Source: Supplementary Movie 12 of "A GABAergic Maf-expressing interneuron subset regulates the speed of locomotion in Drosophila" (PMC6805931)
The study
The authors map the TJ-expressing neurons and activate subsets of them, sorted by neurotransmitter, in freely moving larvae to test what they do in posture and locomotion.

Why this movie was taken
It tests the glutamatergic TJ subset (5 interneurons and 6 motoneurons per abdominal hemisegment). A third-instar (L3) larva carries vGlut-LexA, lexAop>stop>dTrpA1 and TJ-Flp, so the heat-gated channel TrpA1 is expressed only in cells that are both TJ-positive and glutamatergic. TrpA1 is off at 23 °C and activates the neurons at about 31 °C. The opening card gives genotype, stage and 23 °C; a 31 °C part is expected from the protocol, and a return to 23 °C is possible, but check the cards. The view is greyscale, with no fluorescent marker described; in the paper's manual assay larvae are on an agar plate. Frame interval, playback speed and scale are not given.

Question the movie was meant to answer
Do the larva's posture and movement differ between the temperature at which these neurons are not activated and the one at which they are, and if so how?

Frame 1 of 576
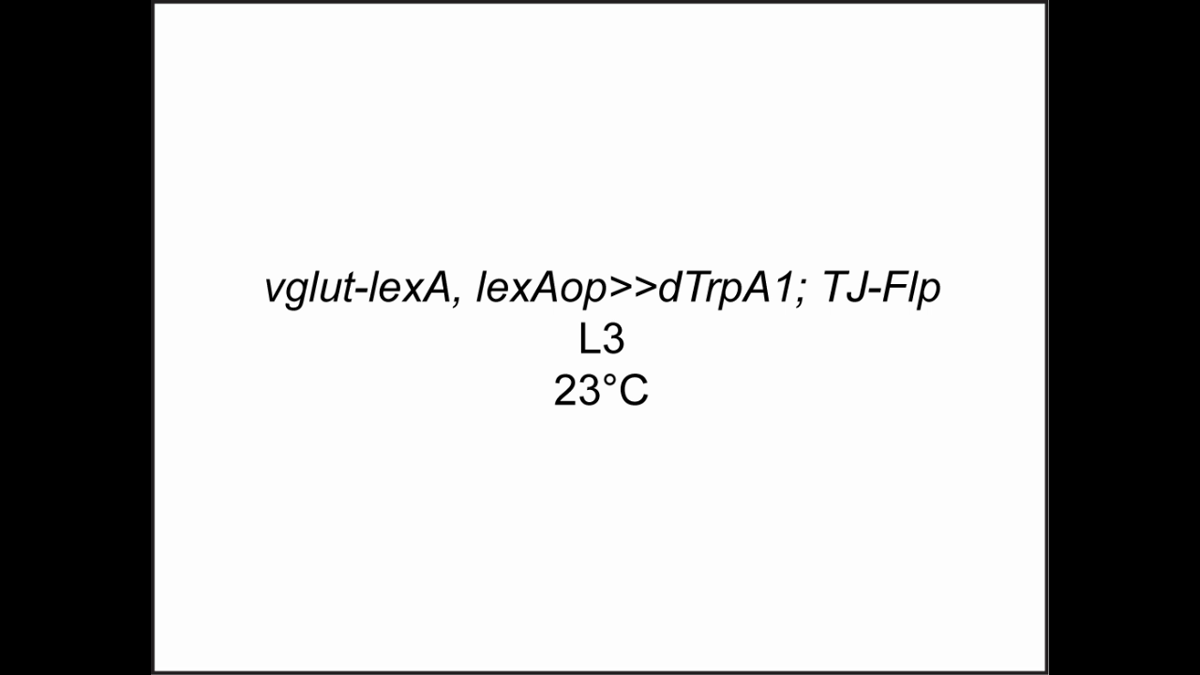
At 23 °C the TrpA1 channels in this third-instar larva should be closed, leaving its glutamatergic TJ neurons to fire only as their own circuits drive them. The frame is a card giving genotype, stage and temperature, so no animal or behaviour is visible yet.

A larva normally crawls forward by passing waves of muscle contraction from tail to head. In each segment, interneurons of the nerve cord time the motoneurons, which shorten the body-wall muscles against a fluid-filled body; left-right differences in contraction bend it for turning. Fly motoneurons excite muscle with glutamate, whereas glutamate released within the cord often inhibits, through glutamate-gated chloride channels. The targeted set mixes both kinds of cell, 5 interneurons and 6 motoneurons per abdominal hemisegment. TJ-Flp removes the stop cassette and vGlut-LexA drives the channel, so only cells with both identities carry it.

Warming to about 31 °C should let cations in and depolarise these cells in all segments together, overriding their normal sequence. Motoneuron drive could tonically shorten muscles, while interneuron drive could silence or mistime others, so any phenotype will be the sum of both. The 23 °C footage will give this genotype's baseline, though heat alone can also alter crawling.

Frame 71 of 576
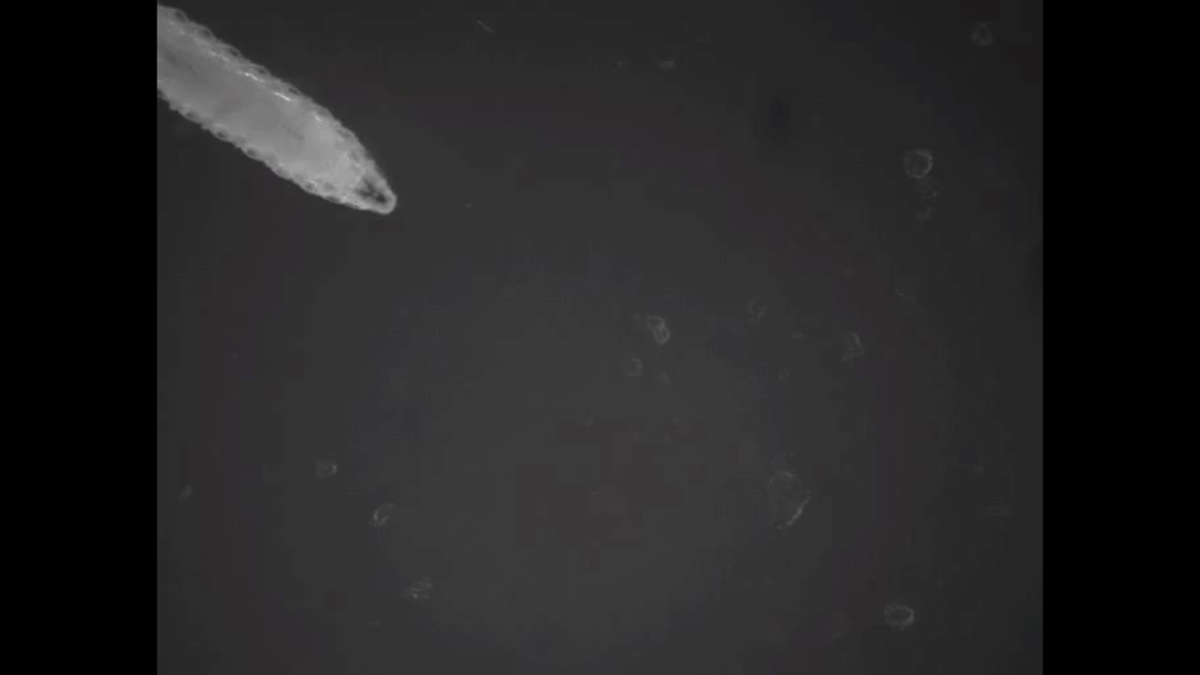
At what should still be the non-activating 23 °C, the larva holds its front half straight and extended on the substrate, with no bend to either side. The left and right body-wall muscles must therefore be pulling about equally, as expected if the glutamatergic TJ neurons are not being driven by TrpA1. The narrow end in view is probably the head: it tapers smoothly, and the dark structure inside it fits the sclerotised mouth hooks and feeding skeleton. The rear of the animal is still out of view.

The scalloped flanks are the folds of soft cuticle between and within segments. They let each segment shorten and re-lengthen as internal fluid pressure opposes the muscles. The head pointing into open space suggests the larva is crawling forward into the area, but one view of the animal cannot show a contraction wave or its direction. So far this is a baseline posture, not yet a baseline gait.

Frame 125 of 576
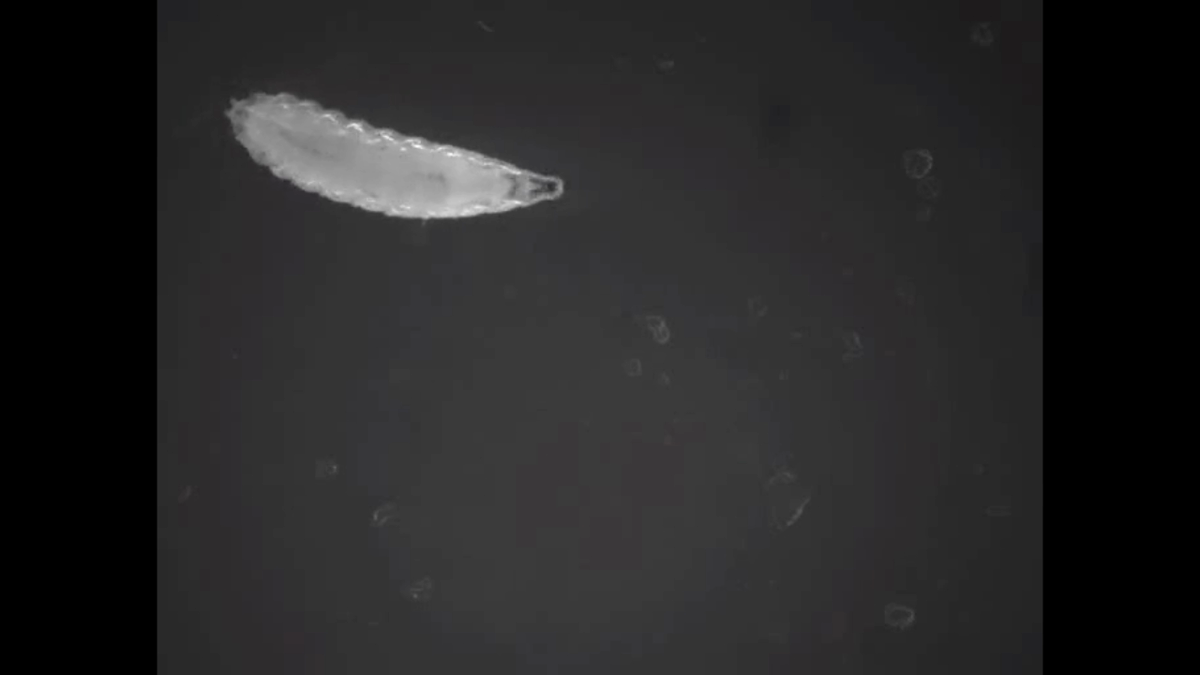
The larva is crawling forward and steering, so with TrpA1 presumably still closed, its motor circuits can produce both propulsion and turning. The end with the dark feeding skeleton leads throughout, which confirms it as the head, and the tail follows it into view. The head thrusts out to a narrow point, draws back into a blunt cone, then extends again, while the tail advances. This fits repeated peristaltic strides, although the contraction wave itself is not resolved segment by segment.

Midway, the head and thorax swing sharply to one side while the abdomen keeps its old line. The body then straightens onto the new heading as the larva moves on. Anterior muscles on the inside of the bend probably contracted more strongly than their opposite partners, and left-right balance then returned. The slight curve that remains is therefore part of normal steering. Any phenotype at 31 °C would have to differ from this flexible, brief bending.

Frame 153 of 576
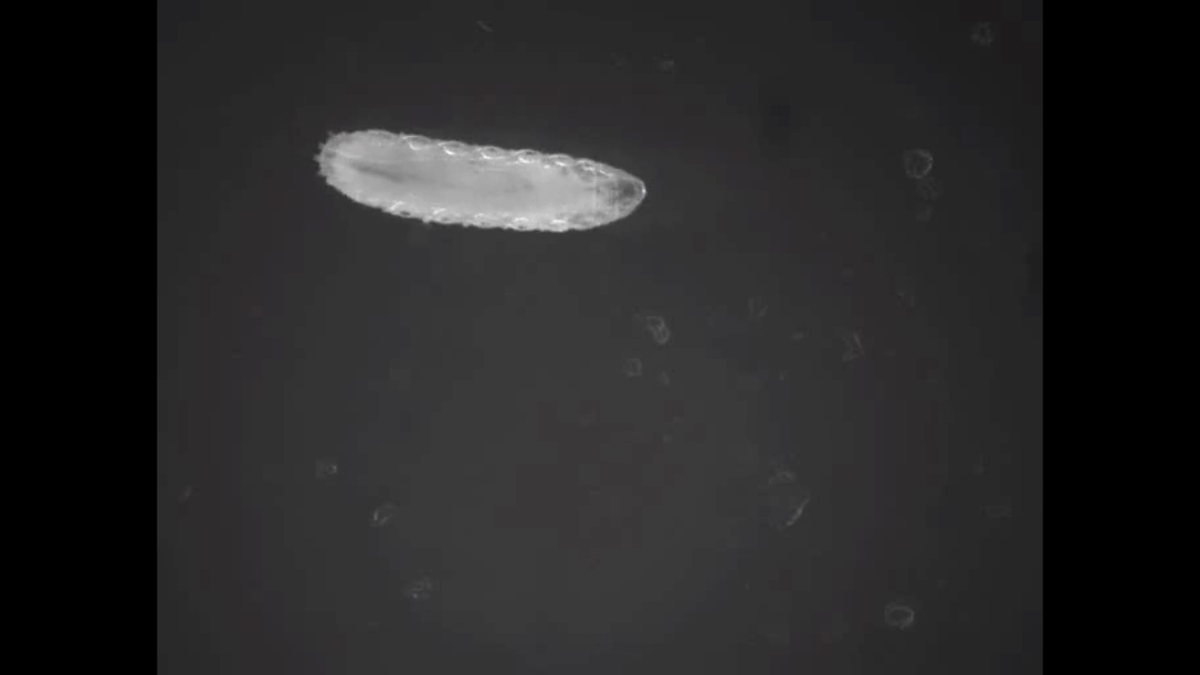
The larva crawls forward in discrete strides, giving a baseline gait to go with the earlier posture. Its head tip first stays almost in place while the tail catches up and the body shortens, ending with the head and thorax drawn into a blunt cone. The head then shoots forward and narrows, and the body lengthens. The cycle repeats: the head barely advances while the tail keeps gaining and the front turns blunt again. Overall, the animal advances by about a quarter of its length.

The near-stationary head is probably anchored by its mouth hooks as longitudinal muscle contraction travels forward. When the wave reaches the thorax it blunts the front, and relaxation plus internal pressure then re-extend it. The tail also advances during the head's thrust, consistent with the tail, gut and head moving together at the start of a stride, as described in other larval studies. The remaining bend has straightened out, so left-right drive looks balanced again.

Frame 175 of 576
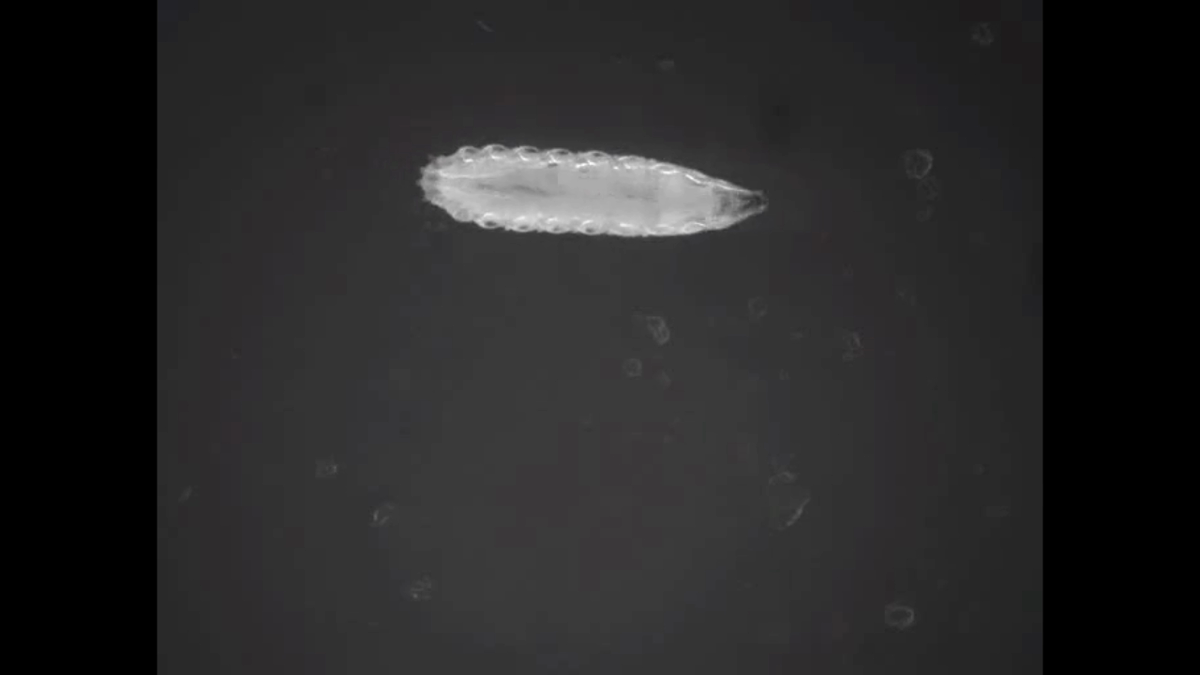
The larva completes one stride and starts the next, and the contraction wave now shows in the body wall. The head thrusts forward and narrows as the tail also gains ground, and the folds over the rear segments bulge. The crowded folds then appear in the mid-abdomen while the rear flanks smooth out. Finally the thorax is drawn into a blunt cone, before the head shoots out and the tail advances again. This is the tail-to-head sequence expected if the nerve cord recruits motoneurons segment by segment, with the rear segments relaxing as the wave moves on.

Between thrusts, both head and tail nearly stop while the wave crosses the middle, so most of the tail's progress comes around the head thrusts, more clearly than the last note suggested. The animal gains about a third of its length on a nearly straight course. Such sequential shortening, with relaxation behind it, is what simultaneous activation of the TJ neurons could disrupt.

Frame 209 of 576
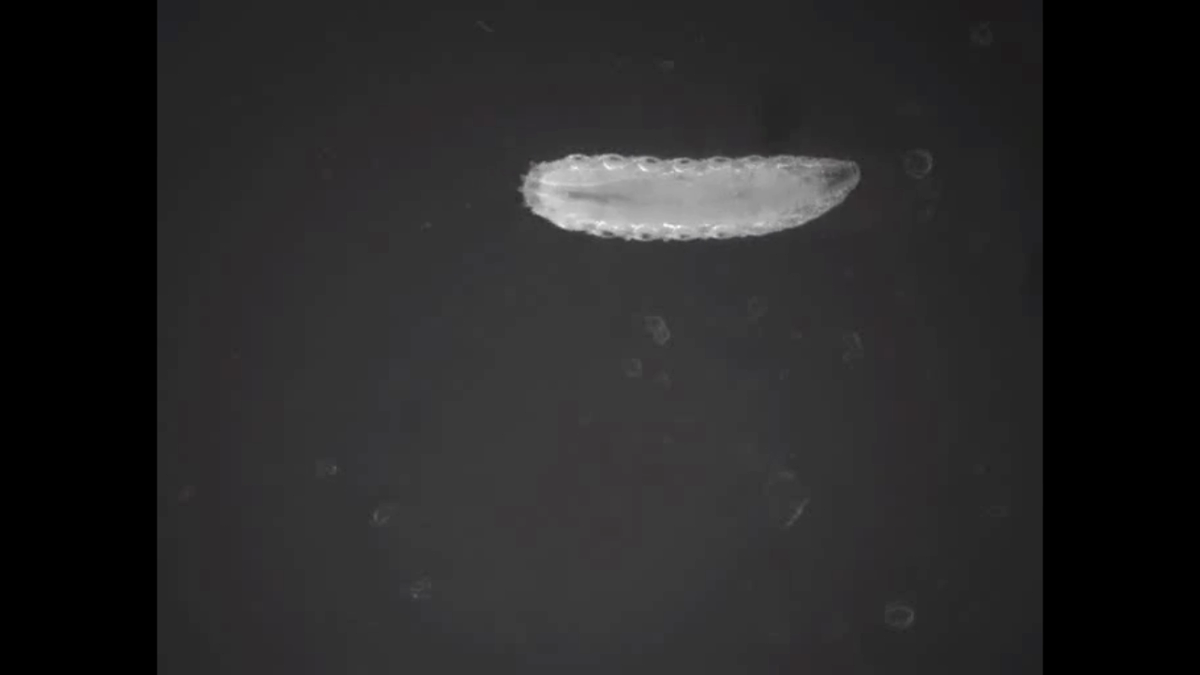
The larva repeats its forward stride very regularly while making a shallow turn, so the presumed-baseline rhythm and steering run together. Bulging folds return to the rear flanks at roughly equal intervals, and between returns the crowded folds pass through the mid-abdomen toward the thorax. Over a little under two cycles the animal advances about 30% of its length; the one full cycle from tail pause to tail pause takes about 18 frames and gains close to 20%, suggesting a steady rhythm of segmental motoneuron activity.

The tail starts to gain while the front is drawing in blunt and the body is near its shortest, and it moves fastest within about one frame of the head thrust. The rear probably starts the next contraction as the previous wave finishes in the thorax, and head and tail then move together, as in the piston phase described in other larvae [PMC9199175]. Both ends nearly pause afterwards while the folds travel forward.

The head and thorax also angle to one side while the abdomen stays nearly straight, probably from slightly stronger anterior contraction on the inner side. Propulsion continues through this mild bend.

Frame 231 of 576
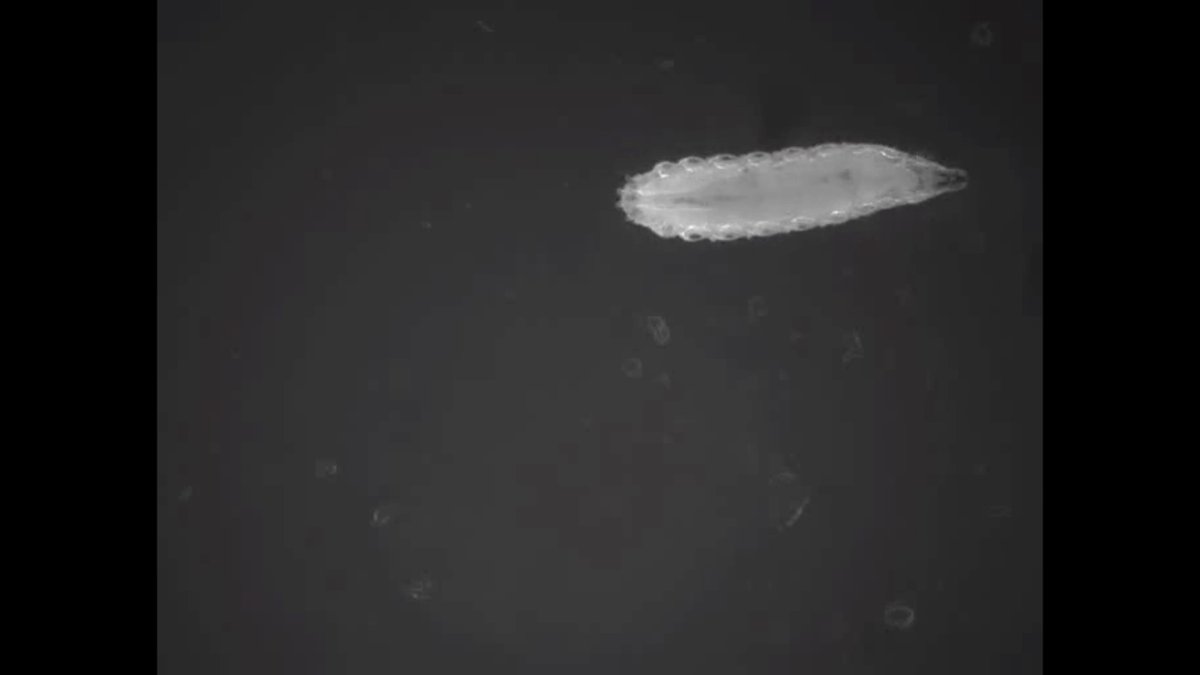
The larva takes another full forward stride and switches the direction of its steering, still with TrpA1 presumably closed. After a first thrust, the head tip stays almost fixed, probably anchored by the mouth hooks, while the tail keeps gaining and the body shortens by about 14%. The rear segments stretch into a narrow, smoother end as the crowded folds move to the mid-abdomen and then the thorax. As the front turns blunt, the rear flanks bulge again and the tail makes its fastest gain. The head then shoots out by about 15% of body length. This supports the overlap proposed last time: the next rear contraction begins as the old wave finishes in front.

The earlier bend fades as the abdomen swings into line with the new heading, and the final thrust points the head slightly to the opposite side. Bias between left and right anterior motoneurons can therefore reverse from one stride to the next, probably without interrupting the propulsive wave.

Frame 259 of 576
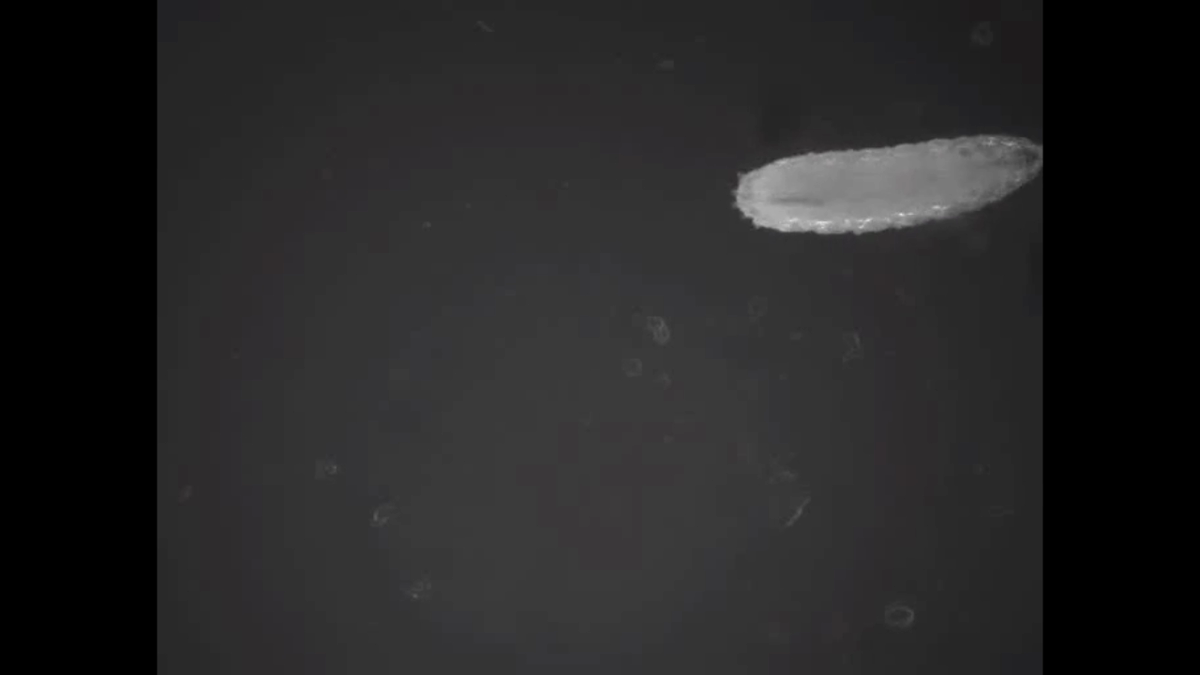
The larva runs about one and a half more forward strides without stalling, so its baseline rhythm holds as it leaves the view. Bulging rear folds and a pointed, outstretched head recur about 18 frames apart, like the earlier cycles, and the tail advances by about a third of body length overall. After each head thrust the tail end narrows and protrudes, presumably because the rear segments relax and internal pressure re-extends them. The crowded folds then move forward, the thorax blunts, and the tail makes its fast gain. The larva ends blunt-fronted and about a tenth shorter than at the start, apparently just before another thrust, although the head is now at the edge of view.

The head's slight turn seen last time reverses almost at once and the course then stays nearly straight, so that deflection was probably a brief head movement rather than a switch in steering. Neither sustained bending nor tonic shortening appears.

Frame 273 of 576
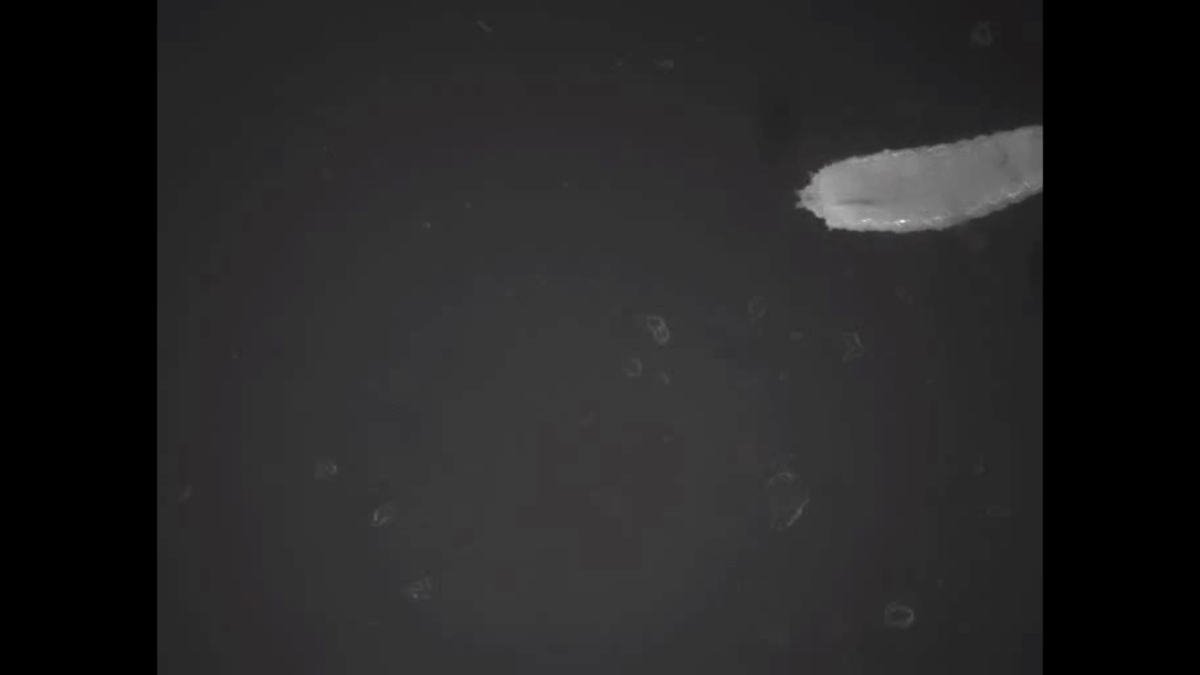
The larva carries its rear segments through most of another stride as its head leaves view, so the crawling rhythm is still intact in the part of the body that can be seen. The tail first advances quickly, by about 14% of body length, while the rear flanks bulge into crowded folds. This fits longitudinal muscles shortening the last segments and pulling them forward. The tail then nearly stops, and its tip pushes out as a narrow cone while the flanks just ahead smooth and the folds move toward the mid-abdomen. The rear muscles have probably relaxed, letting pressure displaced by the advancing wave re-extend the soft terminal segments. At the end the tail begins to creep forward and draw in, probably as the next rear contraction builds.

The phases match earlier cycles: a brief rear contraction followed by a longer pause as the wave travels forward. The head thrust and any steering can no longer be judged.

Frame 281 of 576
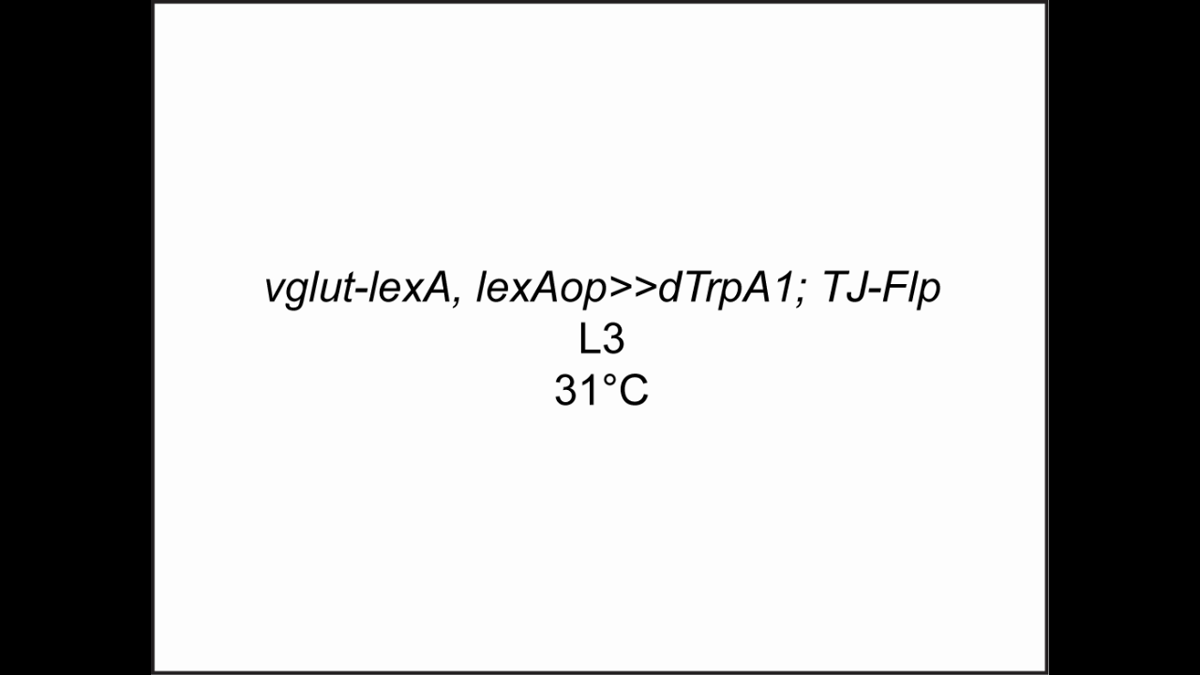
At 31 °C, now given on a new card for the same genotype and stage, the TrpA1 channels should open and depolarise the glutamatergic TJ interneurons and motoneurons in every segment. No larva is in view, so nothing yet shows how the body responds. The card also closes the 23 °C section, so the regular strides and brief, reversible bends described so far are the non-activated baseline.

Because the movie cuts between temperatures, it does not show the onset of activation, how long the neurons have been driven, or whether this will be the same animal. Tonic motoneuron drive would probably show as lasting shortening or bending, whereas interneuron drive that inhibits or mistimes motoneurons could instead weaken or stall the waves, leaving segments slack. Heat alone would more likely change stride rate than abolish the tail-to-head sequence, though only a control without TrpA1 could separate the two.

